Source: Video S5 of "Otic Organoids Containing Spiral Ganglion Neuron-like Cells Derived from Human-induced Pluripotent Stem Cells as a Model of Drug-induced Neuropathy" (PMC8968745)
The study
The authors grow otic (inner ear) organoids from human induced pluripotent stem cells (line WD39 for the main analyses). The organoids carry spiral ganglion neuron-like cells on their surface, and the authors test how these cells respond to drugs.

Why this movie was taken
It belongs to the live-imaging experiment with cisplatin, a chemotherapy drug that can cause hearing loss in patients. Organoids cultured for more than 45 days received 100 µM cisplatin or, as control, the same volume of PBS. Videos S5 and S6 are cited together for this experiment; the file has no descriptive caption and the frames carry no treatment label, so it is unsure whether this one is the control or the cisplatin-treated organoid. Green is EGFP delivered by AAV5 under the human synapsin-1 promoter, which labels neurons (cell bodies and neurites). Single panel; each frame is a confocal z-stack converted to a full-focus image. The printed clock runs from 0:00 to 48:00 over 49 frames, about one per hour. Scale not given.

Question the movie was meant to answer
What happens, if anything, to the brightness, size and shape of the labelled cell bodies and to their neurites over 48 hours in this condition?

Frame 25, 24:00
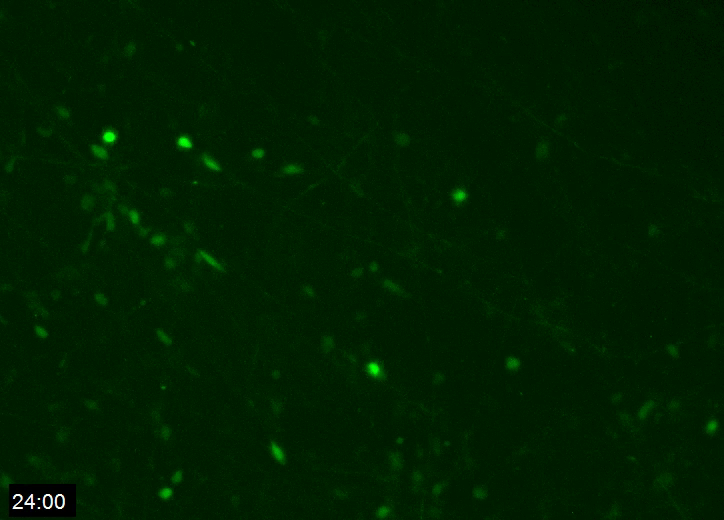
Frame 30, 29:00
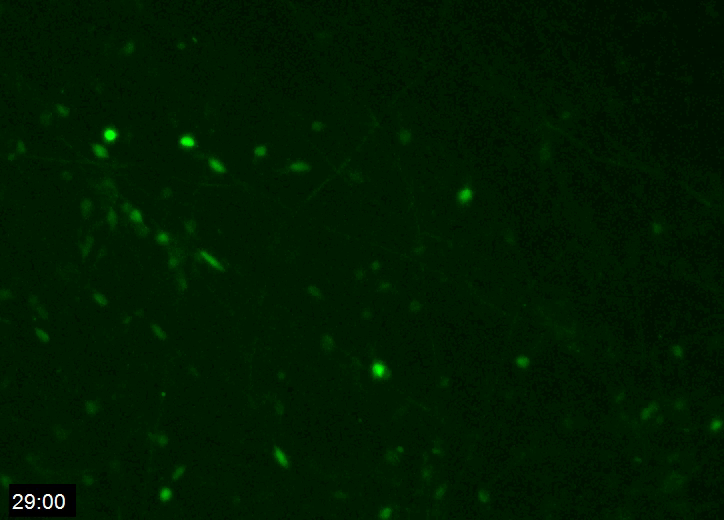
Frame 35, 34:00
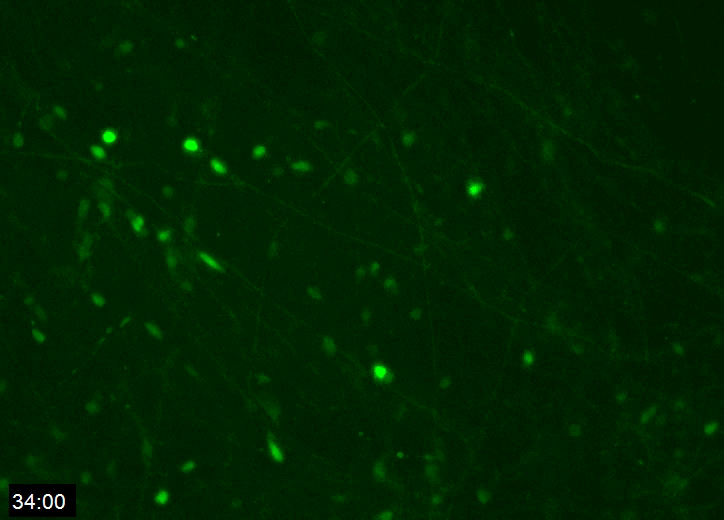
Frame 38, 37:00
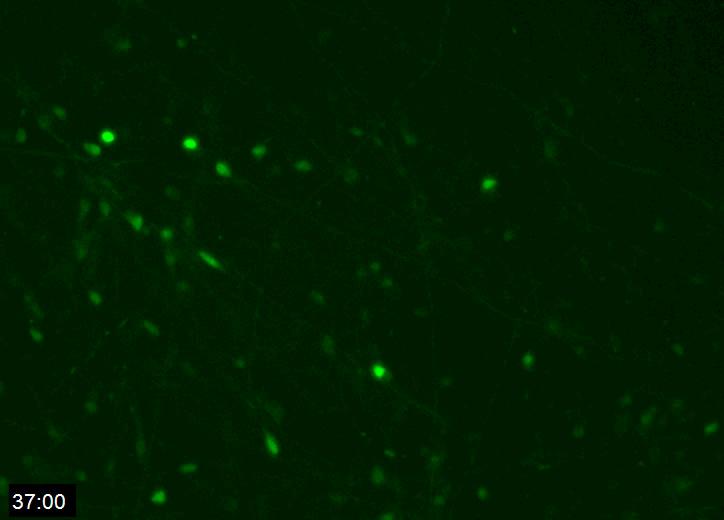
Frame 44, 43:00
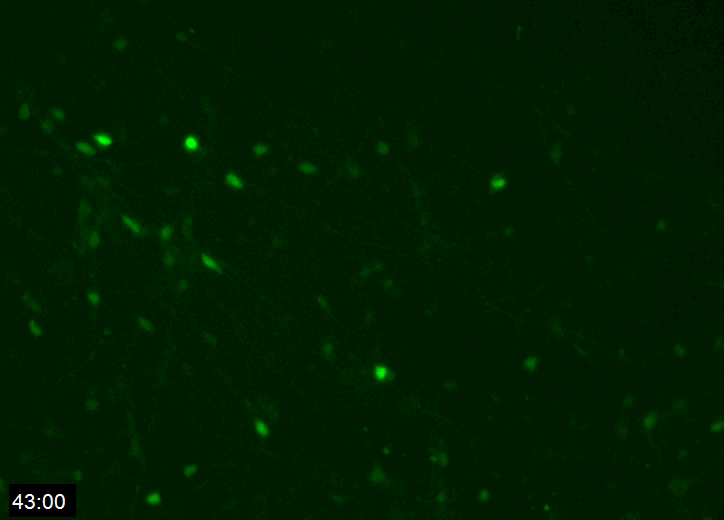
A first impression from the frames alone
A stationary dim soma abruptly begins a long, directed, accelerating journey toward the left cluster. Seen: measured against the slender neuron, this dim cell stays almost fixed from about 24:00 to 32:00, then moves consistently toward the cluster. It goes slowly at first and fastest around 45:00 to 46:00, and ends beside the slender neuron. My contact-sheet estimate for the whole path is well over five soma lengths, possibly near ten. Inference: this is the best candidate for directed neuronal migration in the movie, possibly along a fibre or toward an attractant from the cluster. Acceleration with proximity would fit a gradient or a switch to a guiding fibre. Two small bodies are present near its path at 46:00 to 48:00, so identity in the fastest step is uncertain.

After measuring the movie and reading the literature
A still nerve-like cell suddenly travels across the organoid
In one film of an untreated inner-ear organoid, one small glowing body that had stayed put for about 33 hours set off and travelled roughly 0.1 mm in 15 hours, in two runs separated by a rest, while nearby cells moved far less.

No marker, z-stack or faster film was available, so cell type, mechanism and cause are untested. What follows rests on one body in one control movie, 1 of 99 tracks.

A small round body low in the field stays in place from frame 2, moving only with its tissue, until 33:00. Within the next hour it shifts 20 px. By 48:00 it has gone 150 px net along a path of 157 px, about 110 um by the Fig S9A scale bar. Five reference cells move 5 to 38 px. The first reader's observation stands, and the identity doubt at 46:00 is largely resolved: the second body there is a dim cell present since 25:00.

The pattern differs from the first reader's reading. The cell makes a run (20, 14, 5, 9 px/h), nearly stops for about three hours, makes a second run peaking at 25 px/h, then slows. When moving it stretches from about 7 to 15 px, its long axis a median 7 degrees from travel. Vacated places go dark and later places are empty beforehand, so a relay of different cells is unlikely. Its flux relative to neighbours varies between 0.29 and 0.57 without lasting loss, and the departure frame is also a brighter frame; both leave some doubt.

Results against the proposed mechanism: no acceleration with nearness, no labelled fibre under the path, and a first run that is leftward. One path cannot show an attractant. A second body may also relocate, by 64 px, but brightness passes between peaks that already existed, so separate bodies fit as well.

Fig S9A shows this field as the control. The paper measures brightness, area and neurite fragmentation, and describes bundling over months; I found no report of migration. S3 shows no equal; S4 and S6 hold moving bodies amid dying cells and debris and cannot test it. It repeats in 0 of 3 movies.

Active migration is the best explanation (0.75). Neuronal identity is inferred from the reporter; 76.8% of labelled cells were MAP2-positive. A glial or scavenging cell, or carried debris, remains possible. The speed lies within the slower cortical range of 6-26 um/h (PMC2440755), and stop-and-go motion is known in human brain organoids (PMC8634123). The nearest known result is directed migration of zebrafish otic neuroblasts (PMC10651105). What is left as new is one live example in a human otic organoid.

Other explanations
1. Several cells lighting up in turn at different depths: about 0.07. For: hourly full-focus images, varying flux, 20 and 25 px steps. Against: one clear peak per frame, simultaneous vacating and arrival, aligned elongation.
2. Stage drift or tissue flow: about 0.02. The five reference cells move 5-38 px against 150 px.
3. Refocus or brightness change as the cause: about 0.02. For: frame 35, the frame of departure, is brighter (mean 26.7 to 35.6). Against: other cells do not shift and movement continues for 14 h.
4. Loose debris or an apoptotic body carried passively: about 0.1. For: small and round at rest; S4 has a drifting body moving about 60 px/h. Against: pause, shape change along travel, no lasting loss of brightness.
5. Non-neuronal motile cell (glial or mesenchymal) with leaky expression, or a scavenging cell carrying GFP: about 0.2 and compatible with active migration. No marker rules it out.
6. Soma dragged by tension in a neurite: about 0.05. The 33 h rest, the pause and the bend fit less well.

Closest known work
PMC10651105 (passages opened), nearest: zebrafish otic neuroblasts actively and directedly migrate and coalesce around pioneer neurons. Same: otic-lineage neuronal cells moving to a neuron group. Differs: embryo in vivo, newly delaminated cells, many cells with perturbations.
PMC8634123 (passages opened): human interneurons in fused cerebral organoids show saltatory movement with dwell phases. Same: stop-and-go motion in human organoids. Differs: cortical interneurons.
PMC2440755 (passages opened): saltatory migration of cortical neurons, slower group 6-26 um/h; the speed here falls inside. Differs: cortex, fibre-guided.
PMC3981815 (abstract only): Sox10 deletion alters neuronal migration in mouse ear.
PMC12775872 and PMC10212712 (searched inside): otic neuron organoids, no match for migration or live-imaging terms. PMC12866767 (searched inside): time-lapse of otic spheroids, no migration passage.
Left as new: only the setting - one live example in a human otic organoid older than 45 days.

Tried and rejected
Other dim bodies: (170,434) and (168,339) move 36-38 px leftward but do not go to the slender neuron. A tracker limited to 12 px steps missed the traveller; with 28 px steps it found (279,348) to (166,287), frames 1-49, the largest neighbour-corrected displacement in S5 (124 px). Five other S5 tracks and 9 of 92 S6 tracks exceed 60 px; they were not verified by eye and may be linking errors, so I cannot say that the traveller is unique. Tracker not run on S4. Tested and not supported: labelled-fibre guidance, proximity acceleration, drift and refocus as cause. The possible second mover was kept as unproven.

